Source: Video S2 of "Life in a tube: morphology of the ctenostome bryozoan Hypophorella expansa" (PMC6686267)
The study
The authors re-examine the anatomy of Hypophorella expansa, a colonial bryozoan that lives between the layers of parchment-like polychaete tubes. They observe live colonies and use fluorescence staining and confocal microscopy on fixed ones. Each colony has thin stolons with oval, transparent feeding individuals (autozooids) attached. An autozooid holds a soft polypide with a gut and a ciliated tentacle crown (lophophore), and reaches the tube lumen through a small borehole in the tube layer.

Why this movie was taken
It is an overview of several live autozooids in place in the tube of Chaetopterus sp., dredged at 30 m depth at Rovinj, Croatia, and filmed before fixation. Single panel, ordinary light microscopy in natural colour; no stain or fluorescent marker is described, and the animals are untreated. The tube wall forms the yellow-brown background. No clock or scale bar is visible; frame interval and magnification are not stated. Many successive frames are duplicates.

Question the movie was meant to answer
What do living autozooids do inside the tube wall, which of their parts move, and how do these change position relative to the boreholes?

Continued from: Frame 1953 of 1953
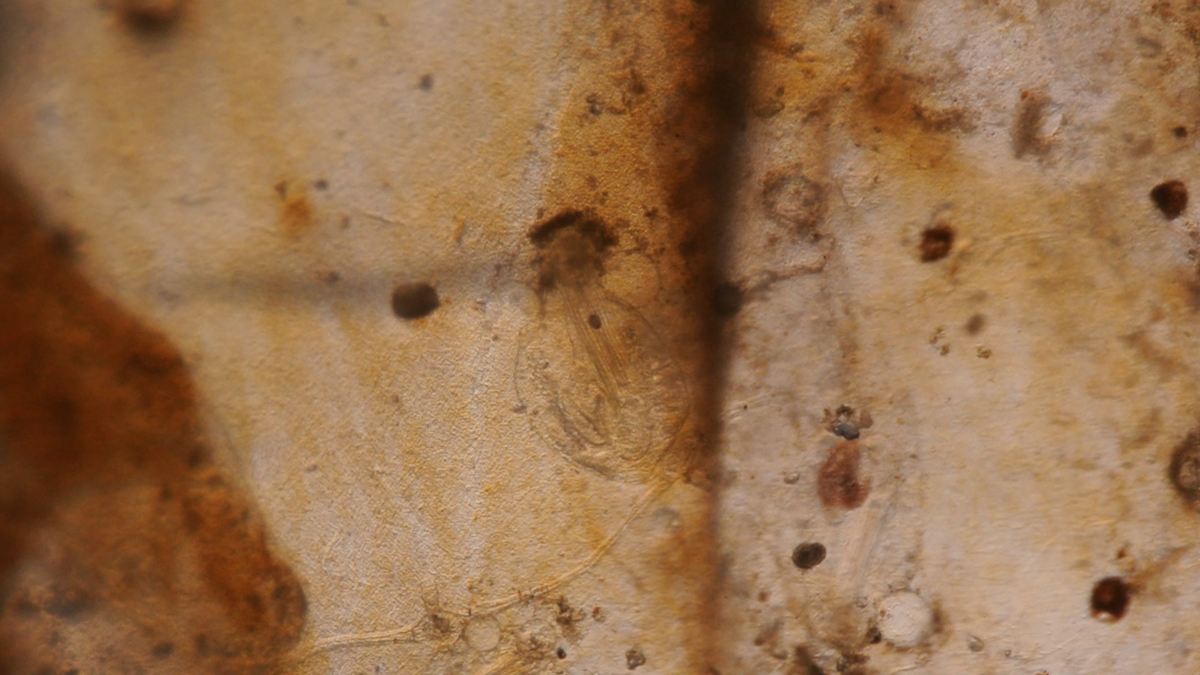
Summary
*Hypophorella* zooids live between the tube layers and reach the lumen through boreholes. With no clock, times are frame numbers, and duplicates make speeds approximate. The central zooid began retracted, tentacles bundled below the aperture. It started to evert at about frame 190, with lophophore and gut moving outward together, and by 285 its crown had opened. It swung the crown sideways by about 12 degrees at 309–317, partly recoiled, then held it out until an abrupt withdrawal at 733–741 repacked tentacles and gut. The asymmetry suggests slow coelomic pressure outward and fast retractor muscles inward, as in other bryozoans, but neither was resolved. The neighbour, already extended at frame 1, withdrew in steps from 741–745 until its tips were lost by 837. Neither crown re-emerged. The central polypide still moved inside its body: it crept outward and jerked back at 813–817 and 833–837, advanced again until 933, and was drawn back by 957 in an aborted eversion. A third polypide, a reddish gut moving together with a pale tentacle bundle, twitched inward (161, 189, 1129, 1169–1185) and slid outward at the end.

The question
The movie answers this largely. The polypide moves while the body and borehole stay in place. The central crown passes from inside the body (frame 1), through the borehole (about 240–261), to an open fan in the lumen (285–733), then back inside (737–741). The gut is drawn toward the aperture during eversion and refolds basally on withdrawal. Even a withdrawn polypide slides and twitches behind its borehole. The vesicles and body outline show no obvious movement. Feeding has limited support: one particle swept into the central crown between about 545 and 610, several times faster than particles outside, and then lingered there. Ciliary beating and swallowing were never resolved. The muscles and the trigger of withdrawal also remain unidentified.

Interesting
1. The neighbour began withdrawing within about four to eight frames of the central zooid, but in steps, while the third polypide did not react and the tube did not shift. The two may share a stimulus with different thresholds, or a signal may pass between them. Confidence is low, since coincidence is possible. Touching one crown, with stolons intact or cut, while filming all three would test it.

2. The small dark body was not evident below the aperture at frame 1 but was there at 741, and then moved with the tentacle bundle and gut through every creep and jerk. It is therefore very probably inside the zooid. It may be the particle that entered the crown, trapped on withdrawal, or a faecal pellet, since the anus of this species opens on the tentacle sheath near the vestibule (PMC7496372). Its origin is uncertain. Tracer beads and depth-resolved imaging would test this.

3. The paired vesicles kept their size in plan view through eversion and withdrawal, which argues against a role as fluid reservoirs and suits a spacer role. Confidence is moderate, because thickness is unseen. Measuring vesicle volume optically, or puncturing one and watching eversion and layer spacing, would test it.

